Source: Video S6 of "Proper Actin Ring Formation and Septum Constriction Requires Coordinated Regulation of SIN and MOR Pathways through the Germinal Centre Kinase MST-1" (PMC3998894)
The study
The authors work on the filamentous fungus Neurospora crassa, whose hyphae are divided by cross walls (septa) built with a contractile actomyosin ring. They ask what the germinal centre kinase MST-1 does in septum formation and how it relates to two kinase networks, the septation initiation network and the morphogenesis network.

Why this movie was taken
To follow actin directly during septum formation in a living hypha of the mst-1 deletion strain (Δmst-1), for comparison with wild type. Lifeact-GFP (green) reports F-actin; it is the only colour mentioned in the caption. Single panel, described as a 4D reconstruction of z-stacks in a time series. Scan intervals are given only generally, as 0.5 to 3 s for periods up to 40 min; the methods give 3 to 15 s. No clock or scale bar is visible in the frames seen, and no scale is stated.

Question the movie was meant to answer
How is F-actin arranged, and how does it change over time, during septum formation in a hypha lacking MST-1?

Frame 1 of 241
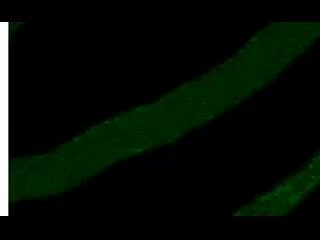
This hypha is a walled tube of continuous, multinucleate cytoplasm that grows at its tip and partitions itself behind the tip with cross walls. In *Neurospora* and other filamentous fungi, actin cables first gather at the cortex as a loose tangle at the future septum; myosin II, formin and tropomyosin help compact this into a ring, which constricts as chitin and glucan are laid down behind it, usually leaving a central pore. The septation initiation network and the morphogenesis network (MOR) govern when and where this happens. MST-1 is a germinal centre kinase linked to them, so a hypha without it, as the file's place in the series indicates this one to be, tests whether actin still gathers into one orderly ring.

At present the hypha is between septation events, or just before one. Lifeact-GFP is spread faintly and evenly through the cytoplasm, most likely as probe that is unbound or on G-actin, and no band, cable tangle or ring crosses the tube. The only concentrated F-actin is a scatter of small cortical spots along both flanks, probably actin patches, which in fungi mark endocytic sites. The neighbouring hypha carries brighter, denser spots, so actin organisation or probe level differs between hyphae.

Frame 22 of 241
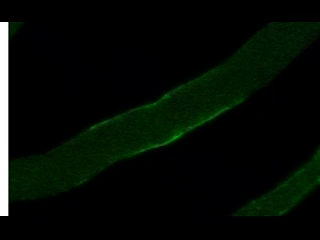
The hypha has now started assembling septal actin, which settles the earlier uncertainty: it was just before a septation event. Lifeact-GFP first concentrated at one spot on the cortex of one flank, then at the opposite flank. From there F-actin spread in both directions into near-continuous cortical lines spanning roughly three to four hyphal diameters, while cortex farther away stayed weak.

This broad, lengthwise layer fits the cortical actin tangle that precedes a ring in other *Neurospora* work, here probably seen edge-on so that individual cables are not resolved. In wild type, myosin II and tropomyosin are in the tangle from its outset, whereas the formin BNI-1 and the anillin-like BUD-4 are detected only later, during the change from tangle to ring (PMC4011870). Capture of existing cables is therefore at least as likely here as formin-driven polymerisation; these frames cannot separate the two. The brightest patches now face each other near the first site, perhaps where myosin will begin compaction, but no band crosses the hypha and nothing is constricting. Without MST-1, if the genotype is right, actin can therefore still be recruited locally to the cortex; whether it condenses into one ring remains open.

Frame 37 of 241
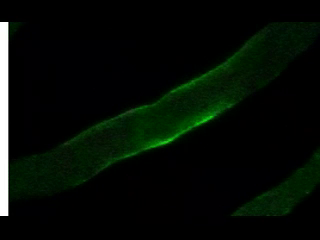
The hypha is still loading F-actin onto the septal cortex, and parts of the tangle have begun to travel. Lifeact-GFP rose steeply along one flank until that layer was a dense, continuous strip, while the opposite flank filled in later and more weakly. The neighbouring hypha did not brighten, so this is local assembly or capture of filaments.

Along the outer part of the strong strip, on one side of the tangle, faint F-actin features move steadily inward along the cortex, at close to a tenth of a hyphal diameter per frame, while the hypha's outline stays the same width. Displacement of recognisable features fits cables being pulled by myosin II better than filaments simply appearing and vanishing in place, although treadmilling could contribute. On the other side the strip pulls back slightly, and a haze there reaches inward, probably cables wrapping over the curved cortex.

The earlier guess that compaction would start at the facing patches looks weaker: the strong flank now has two bright stretches, one near the first site and one farther along, with no single focus. F-actin still spans more than one hyphal diameter, and no ring or constriction is visible. If this is Δmst-1, actin recruitment is robust, but its focusing is unresolved.

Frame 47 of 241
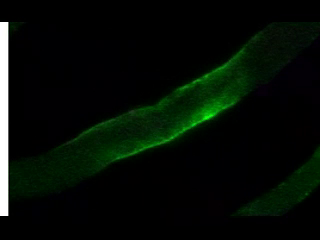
The hypha is drawing its septal actin inward while one stretch of the strong flank outshines the rest. At first the Lifeact-GFP evened out into one long strip there. The stretch near the first site then dimmed to a thin line, while the other became the brightest F-actin in the hypha. At the strip's faint far end, F-actin features keep moving inward along the cortex, at about a tenth of a hyphal diameter per frame, and the strip shortens there.

From the brightest stretch, F-actin now spreads as a broad haze over much of the hypha's width toward the opposite flank, whose line persists and has become beaded. This is probably tangle cables on the curved cortex, but the hypha's outline is beginning to narrow, so imaging nearer the surface probably adds to the haze and to the dimming of the flank line.

The inward travel supports myosin II moving cables along the cortex. It does not show that the brightest stretch grew at the other's expense; disassembly at one and assembly at the other would look the same. The layer still extends lengthwise, with no discrete ring or constriction. If this is Δmst-1, cable gathering can begin without MST-1, but a single ring is not yet shown.

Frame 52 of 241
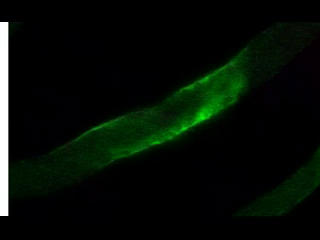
The hypha is now gathering the far end of its septal tangle into a defined edge. The F-actin haze there brightened into a curved rim across much of the tube, beyond which the cytoplasm is nearly dark, and the opposite flank's line drew back toward this rim. Inward pulling by myosin II would pile cables up at such a margin, though filament loss beyond it, or a changing imaged depth, could contribute.

The brightest focus persists on the strong flank, but the stretch that had thinned to a line is thick and lumpy again, so its dimming was brief. A second, weaker haze extends from it toward the opposite flank, whose cortex has also brightened. A dim oblique gap partly separates the two zones.

F-actin is therefore sharpening at one margin while staying spread lengthwise. If this is Δmst-1, two zones could mean poor focusing, or simply an immature tangle; no ring or constriction is visible yet.

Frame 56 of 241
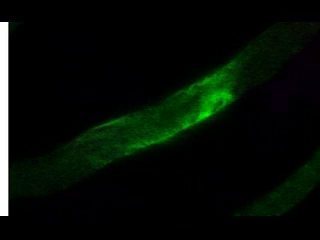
The hypha is now compacting the far end of its septal tangle, and the movement has a clear direction. The curved F-actin rim retreated step by step toward the strong flank's brightest focus, then brightened and merged with it into a dense hooked mass around a small dim gap. A margin that moves inward while its signal rises is better explained by myosin II gathering cables than by filament loss beyond it alone, although new polymerisation could add to the signal.

The loop is too small, and too confined to one flank, to be a contractile ring encircling the hypha; it is probably folded or bundled cables around a cleared patch of cortex, or around an organelle that excludes the probe. Opposite it, the cortical line has broadened into a wavy band, perhaps slack cables being drawn in.

The second zone persists, more weakly, along both flanks. If this is Δmst-1, contraction-like gathering works without MST-1, but it is lopsided and has not yet brought all the actin to one site.

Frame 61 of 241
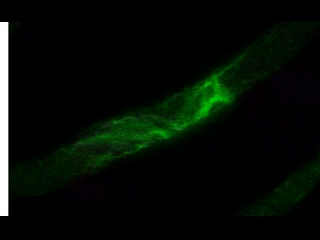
The hypha is condensing its septal tangle around two neighbouring zones. In the first zone, the small gap inside the hooked mass closed, favouring a transient cable fold over an organelle. The far margin on the opposite flank retreated while its strong-flank end stayed nearly fixed. That margin sharpened into bundles joining the main focus, so F-actin now bridges most of the tube's width. A thin cable trails outward along the opposite cortex, perhaps left anchored, and taut, as myosin II pulled the network back.

The second zone now shows lengthwise and oblique cables converging on a bright kink near the strong flank. The hypha's outline has narrowed by about a fifth since the tangle first formed, so the imaged depth has shifted toward the near surface. Part of this new cable detail, and part of the thinning of the flank strip between the zones, is therefore probably cortex coming into or leaving view rather than cables forming or breaking.

The retreat of the far margin still indicates condensation, but there is no closed ring or constriction. If this is Δmst-1, cable gathering survives; whether the two zones will merge is open.

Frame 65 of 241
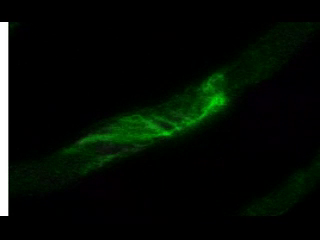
The hypha is now pulling both zones of its tangle taut, and the first zone has lost most of its bridge. The cable trailing along the opposite cortex shortened steadily toward the network, and its remnant curled into a small loop. It probably lost its distal anchor and was reeled in by myosin II, although depolymerisation from its free end could also shorten it. Meanwhile the bundles joining this flank to the main focus thinned, leaving a dim gap between loop and focus; they may have broken, disassembled or slid out of the imaged depth.

In the second zone, the kink sharpened into an apex where straight oblique cables and a thickening lengthwise bundle converge, while F-actin along the strong flank beyond it faded. Straightening with bundling suggests tension on an anchored node.

The strip between the zones is again continuous, so they remain parts of one tangle. If this is Δmst-1, cables can bundle and converge without MST-1, but they still form two foci rather than a ring.

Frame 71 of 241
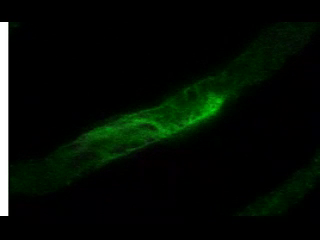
The hypha is remodelling its septal tangle rather than closing it into a ring. In the first zone, the loop on the opposite flank collapsed into a spike, moved inward and briefly rejoined the strong-flank focus, so the lost bridge was not final. Most of that F-actin then merged into the focus or disassembled, leaving a thin opposite line with a new small curl around a dark gap. The focus itself broadened along the cortex instead of tightening.

In the second zone, two oblique cables gave way to one thick cable, probably by bundling, which then bowed as the sharp apex blunted and the lengthwise bundle dispersed into finer mesh. Straight cables turning curved suggest tension was lost, through a slipped anchor or weaker myosin II pull, although a shifting imaged depth may contribute. Fine actin lines have also returned along both flanks.

If this is Δmst-1, bundling persists but gathering looks unstable: F-actin remains lengthwise, with no ring or constriction.

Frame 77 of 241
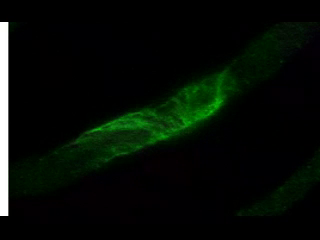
The hypha is turning part of its lengthwise tangle into cables that run across the tube. In the first zone, the strong-flank focus spread along the cortex and dimmed while F-actin spread over the width. A faint curved margin then appeared at the zone's far end and, late in the interval, sharpened into a nearly straight cable joining both flanks. Straightening suggests tension between two cortical anchors, probably from myosin II, although new polymerisation or a changing imaged depth could also reveal such a cable.

The second zone's bowed cable opened into several roughly parallel strands beside a lens-shaped, actin-poor gap. Short oblique cables now fill the stretch between zones and converge on the strong flank at a new point nearer the first zone, so the tangle looks more linked than divided.

The transverse cable may be one face of a forming ring, but its closure is not shown and nothing constricts. If this is Δmst-1, crosswise alignment is possible without MST-1, while actin still spans a long cortical stretch.

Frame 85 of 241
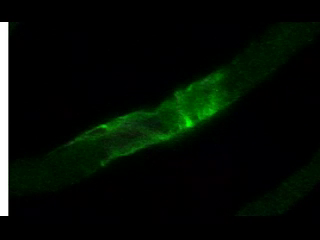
The hypha is shifting its crosswise actin from the far margin to the near edge of the first zone. The far cable, which looked like one face of a ring, frayed into a broad, ragged band and lost its sharp line, so that reading is weaker. Meanwhile the new convergence point on the strong flank gathered F-actin into the brightest focus in the hypha, with a band rising from it toward the opposite flank. Myosin II pulling neighbouring cables in would explain this, as would local polymerisation.

Between the zones, the oblique cables first opened into a mesh around a dim gap, then faded, some perhaps drawn into the focus. The second zone's parallel strands thinned as well, leaving actin mainly along both flanks, ending in a small loop on one and a hooked tip on the other.

The first zone thus holds two crosswise bands with diffuse F-actin between, and neither is a closed or constricting ring. If this is Δmst-1, alignment succeeds repeatedly, but stabilising it at one site does not.

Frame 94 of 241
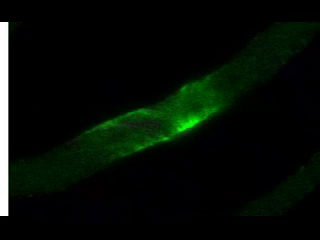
The hypha is concentrating F-actin on the strong flank while losing its crosswise order. The first zone briefly resolved into several roughly parallel cables running from the strong flank across the tube, so the earlier "two bands" were probably part of a wider array. These cables then blurred and faded as the focus at their base lengthened into a dense cortical plaque, leaving diffuse F-actin and a small dim gap beside it. Myosin II may have reeled the cables toward this anchored base, but disassembly across the width with new polymerisation at the plaque fits equally well, and a changing imaged depth could hide cables.

The second zone is shrinking from its outer end: the hooked tip faded first, then the small loop opened and dimmed, leaving shorter lines along both flanks.

The tangle is thus somewhat shorter but lopsided, with no closed ring or constriction. If this is Δmst-1, crosswise cables form without MST-1 but again do not persist.

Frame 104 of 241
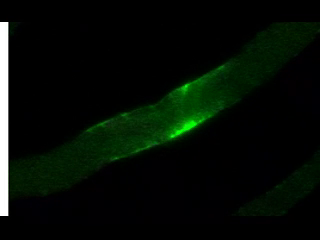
The hypha now holds its septal actin mainly at two cortical sites that roughly face each other across the first zone. On the opposite flank, a blurred edge sharpened into a small bright wedge pointing inward, while a crosswise band briefly strengthened between it and the strong-flank plaque. That band then faded to faint streaks, but both ends stayed bright. This could be an uneven, incomplete ring cut through the middle, or two anchors whose cables were pulled apart or disassembled.

The second zone's curved cable near the opposite flank thickened and slid toward the first zone, as expected for a cable hauled in by myosin II, then disappeared. The F-actin mesh around the dim gap evened out, leaving thin lines along both flanks. The hypha's outline widened slightly at the same time, so the imaged depth was moving toward mid-hypha. Interior cables may therefore have left view rather than disassembled, and the cortical line that lengthened outward beyond the wedge may have come into view rather than grown.

If this is Δmst-1, facing foci can form without MST-1, but they remain unequal, the wedge still lies nearly half a diameter along the hypha from the plaque, and nothing constricts.

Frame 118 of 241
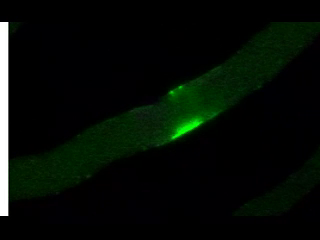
The hypha is now compacting its septal actin into one zone, with the lengthwise tangle shortening from both ends. The second zone's cortical lines retreated along both flanks toward the first zone, each led for a time by a small bright bead, and by the end were almost gone. Slightly later, the opposite flank's outward extension also withdrew. The beads themselves travel inward along the cortex, at roughly a twentieth to a tenth of a hyphal diameter per frame. Moving beads are best explained by myosin II reeling in cables; a change of imaged depth would not produce ordered travel on both flanks. F-actin signal in the imaged section nevertheless falls by about two fifths, so filaments are probably also disassembling as they are drawn in. The plaque's core is at the top of the display range, so gain there cannot be judged.

The strong-flank plaque held its place, probably as a stable anchor. The facing wedge split into two neighbouring spots, perhaps two cables or ring strands seen end-on, and the pair slid together along the cortex by about a quarter of a diameter, bringing it closer to lying opposite the plaque. Only a diffuse haze joins the flanks.

If this is Δmst-1, one site has prevailed, although its actin remains lopsided, with no resolved closed ring or constriction.

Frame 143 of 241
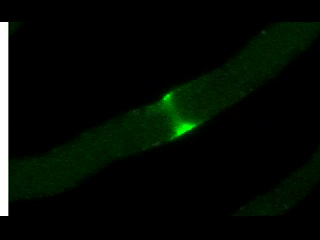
The hypha is condensing its septal actin into one crosswise band, the most ring-like arrangement so far. The opposite flank's withdrawal was not final: its two spots merged while a cortical line grew out again along one side of the site and thickened into a strip. That strip then shortened toward the site as its near end brightened, leaving a compact wedge. The wedge meanwhile shifted about a third of a hyphal diameter along the cortex, until it lay almost opposite the strong-flank plaque, which stayed put. Shortening and displacement with brightening at the anchored end favour myosin II reeling in cables, although polymerisation at the wedge could contribute. A young ring also moves along the hypha in wild type, by about 4 µm, before it settles (PMC4011870), so such a shift is not in itself a defect.

The strong-flank plaque also drew in its tails and became a triangle pointing inward. Between the two, the diffuse haze narrowed into a slightly oblique band, broad at both flanks and thinner midway, with nearly dark cytoplasm on either side. This fits cables converging into a ring seen from the side, its cortical edges brightest.

The band still spans the full width, so this is compaction, not constriction, and closure around the hypha remains unproven. If this is Δmst-1, single-site focusing can succeed without MST-1, after prolonged rearrangement.

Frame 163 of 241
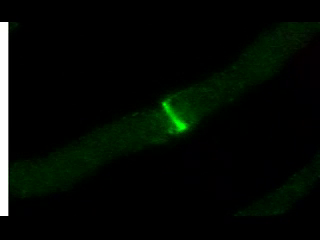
The hypha has condensed its septal actin into one narrow, crosswise bundle that reads as a ring seen side-on. The broad haze between the flanks sharpened progressively into a continuous bar, while the strong-flank triangle and the opposite wedge shrank into its two ends, evening out F-actin along its length. Myosin II probably packs cables together here, with crosslinking or new polymerisation contributing.

The hypha's outline has also narrowed and blurred, suggesting that the imaged depth moved toward its surface. This may exaggerate the sharpening, but actin bright at both flanks earlier and continuous across this face now is what an encircling ring predicts; the far side remains unseen.

Fine cables have reappeared on both sides of the bar, including one along the opposite flank that grew clear and then thinned, probably leftover tangle being drawn in or newly in view.

The bar's slight shortening matches the narrower outline, so constriction is not shown. If this is Δmst-1, ring-like compaction does not strictly require MST-1.

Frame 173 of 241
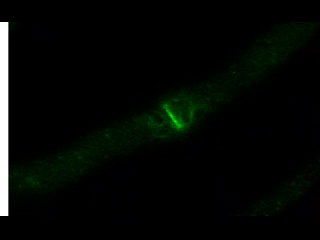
The hypha now appears as a narrow actin ring set within a sparse cable network, and most of this change probably comes from imaging nearer its surface. Both hyphae narrow and lose cytoplasmic haze together, while the bar thins, dims and shortens by roughly a fifth. A slice approaching the near face of an encircling ring would cut a progressively shorter stretch of it, so the shortening is no evidence of constriction. The previous note's claim that cables were packing into a bar is therefore less secure, because part of that sharpening may also reflect depth.

Fine, curved F-actin cables resolve on both sides of the ring. Loops appear first beside its two ends, then a longer cable arcs away from the strong-flank end, with a mesh on the other side. These are probably remnants of the tangle on the curved cortex, some still attached to the ring; myosin II may be drawing them in, but no steady inward movement is visible.

Leftover cables beside a new ring are not in themselves a mutant feature: the same study's wild-type movie also shows a ring with unincorporated cables on its flanks for a few frames. If this is Δmst-1, the ring here is at a comparable, untidy stage.

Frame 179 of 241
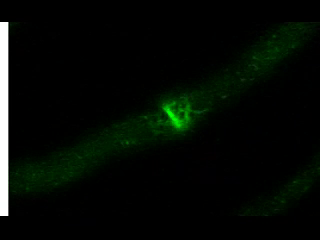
The hypha is drawing leftover cables toward its ring, and one of them forms a second crosswise bundle beside it, while the ring itself keeps roughly its earlier length. The cable that arced away from the ring's strong-flank end has straightened and now reaches toward the opposite flank, forming a V with the ring. Short strands span the gap between the two. The bundle moves closer to the ring, and on the ring's other side a cable that replaced the loops also moves toward it. Movement from both sides, with straightening, suggests myosin II pulling cables anchored at or near the ring. A fine side branch still runs outward from the bundle, first wavy and later straighter.

Lifeact-GFP brightens nearly twofold within a single frame, throughout both hyphae. That is a change in imaging, not F-actin recruitment, so the brighter, thicker ring has no biological meaning here.

No constriction is visible. A cable joined to the ring at one end and diverging from it could be a late recruit, the start of an extra ring, or the next turn of an open spiral; in another Δmst-1 movie of this study, diverging strands of this kind join unclosed rings. If this is Δmst-1, the bundle's later merging or persistence would help separate these.

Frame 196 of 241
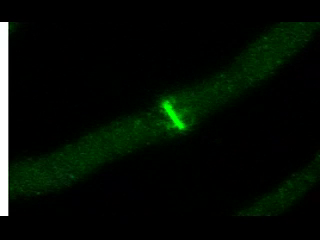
The hypha is taking the leftover cables into its ring, leaving one dense actin bar seen side-on. The second crosswise bundle keeps closing on the ring, the V narrows, and within about seven frames the bundle's near part has merged with it. On the ring's other side, a cable also closes in until it can no longer be told from the ring. Myosin II most likely hauls these cables in. The rest of the bundle breaks into a beaded line, the outward side branch vanishes and the remaining mesh fades, so some filaments were probably severed or depolymerised instead.

When the hypha's outline briefly narrowed again, as it does near the surface, only specks and wisps returned, so imaging depth alone is a poor explanation for the loss. Specks close to the ring may be endocytic actin patches, which in wild type gather beside the septum seconds before the membrane grows inward (PMC4011870), but no such ingrowth can be seen here.

The merging argues against a lasting second ring. The ring looks smoother and brighter, but the image as a whole brightened and the ring now reaches the top of the display range, so added F-actin cannot be measured. It has not shortened, so constriction is not yet visible. If this is Δmst-1, this septation event can resolve into one ring-like structure without MST-1, after slow, untidy gathering.

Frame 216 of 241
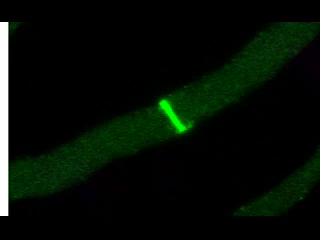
The hypha is holding a single actin ring at full width: assembly looks essentially finished, but closure has not begun. The ring, seen side-on, now reaches both flanks as a dense bar. It lengthened by about a seventh while the hypha's outline widened by a similar proportion and its surface spots faded, so the lengthening probably reflects imaging nearer mid-hypha rather than relaxation of the ring. A constricting ring should instead pull its ends away from the flanks, and no such gap appears.

The wisps beside the ring also faded during this change of depth, so their loss cannot all be counted as disassembly. One short cable persists as a small hook at one end of the ring, brightening late on the side where the second bundle had been. It is probably an unincorporated remnant still anchored to the ring, so clearing is not complete.

The bar stays continuous at this wider outline, where a thin slice through a hollow ring should show two spots. Stacked depths or out-of-focus signal could explain this, but so could actin extending inward; the bar is at the top of the display range along its length, which hides any dimmer middle. The wild-type ring in the same study also appears as a solid bar. If this is Δmst-1, a stable single ring-like structure can form without MST-1.

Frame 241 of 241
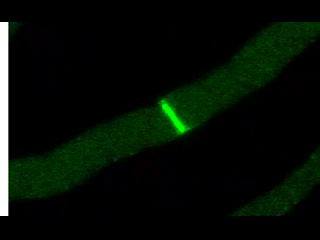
The hypha finishes clearing the tangle and ends the movie holding one F-actin ring, seen side-on across nearly its full width. The remnant hook shrank early in the interval, reappeared briefly and faintly, and was gone again. Faint wisps and a short cortical streak also showed on the ring's other side near the same end and vanished, leaving only a stub there. The hook was therefore not a lasting anchor; its cable was probably absorbed into the ring or disassembled.

The ring is not closing. Its length stays within a few per cent of its value at the start of the interval, and neither end retreats steadily from its flank. One end tapers late and dims in the last two frames, which is too brief and too one-sided to count as constriction. In wild type a finished ring waits about two minutes before it constricts (PMC4011870), and in this study's wild-type movie the ring also stays at nearly full width to the end, so the waiting is not evidence of a defect.

If this is Δmst-1, the hypha can build a single ring-like structure without MST-1, after a long phase of shifting foci and late recruitment of side cables. Whether the bar is a closed ring or an open spiral, and whether it can constrict and lay down wall, remain untested here.

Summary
A *Neurospora* hypha divides its cytoplasm with septa. In wild type, a cortical tangle of actin cables, with myosin II and tropomyosin present from the outset, compacts into an actomyosin ring within about four minutes. The ring waits about two minutes, then constricts as wall is laid down (PMC4011870). Times here are frame numbers, because no clock is visible and the stated scan intervals differ.

At frame 1 Lifeact-GFP marked only faint cytoplasm and cortical patches. By frame 22 F-actin lined both flanks over several hyphal diameters, and one flank loaded first and more strongly. F-actin features were already moving inward along the cortex between frames 22 and 47. Between frames 47 and 104 cables bundled, met at shifting foci and formed crosswise arrays that dispersed. From frame 104 to 118 beads on both flanks travelled toward one site while the outer lines emptied, and by frame 143 the focus on the opposite flank had slid almost opposite the plaque and a crosswise band joined the two. A ring-like bar was clear by frame 163. A second bundle beside it at frame 179 largely merged into it by about frame 186, and one bar of steady length remained at frame 241.

The inward travel of recognisable features favours pulling, probably by myosin II, over filament loss in place, and falling signal suggests disassembly as well; the movie labels no motor. Imaged depth moved toward the surface from about frame 47 to 80, back to mid-hypha by about 115, toward the surface again by about 170, and back after 195. Cables resolve best near the surface, so part of their coming and going reflects depth. Brightness jumps nearly twofold at frame 178 for imaging reasons.

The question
The movie answers the question partly. If this hypha is Δmst-1, F-actin first forms a broad, uneven cortical tangle (frames 22–56). It passes through competing foci and unstable crosswise cables (61–104), shortens to one site (104–143), and compacts into a single ring-like bar (163–241), taking in an extra bundle late. MST-1 would then not be strictly required for one ring-like structure.

The study's wild-type movie is a partial control. There a dense mesh gathers directly into one ring, with no visible second focus, but with leftover cables on its flanks for a few frames. Its ring also stays near full width to the end. Leftover cables and a waiting ring are therefore not mutant-specific; the drawn-out switching between foci may be, although the wild-type movie has only 36 frames and would miss brief events. Without frame intervals, the durations cannot be compared.

The movie does not show whether the bar encircles the hypha. In another Δmst-1 movie of the study, some strands diverge from a ring at one end in unclosed, spiral-like arrangements; the V at frames 173–183 resembles these, but it closed up here. No constriction or septum is shown, and one hypha cannot give the frequency of failures.

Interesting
1. The ring formed about one hyphal diameter from the brightest focus of frame 56, yet within about a third of a diameter of the centre of all visible septal F-actin from frame 22 onward. The site may therefore follow the tangle's balance point, or an early mark there, rather than its brightest focus. I am fairly confident of the positions, less so of the meaning. BUD-4 arrives too late in wild type to serve as an early mark (PMC4011870), so tagging myosin II with actin would be the better test.

2. The flank that loaded more heavily held the anchoring plaque while the opposite focus slid to meet it, so one cortical side may act as the anchor. Confidence is moderate, because depth or tilt could favour one flank. Fast full-depth stacks with tagged myosin II would test this.

3. The ring formed beside a slight step in the hypha's outline that was already present at frame 1. Local geometry might stabilise crosswise cables there, but with one event this is speculative and may be coincidence. Ring positions could be mapped against outline curvature in many hyphae, or hyphae could be grown in shaped microchannels.

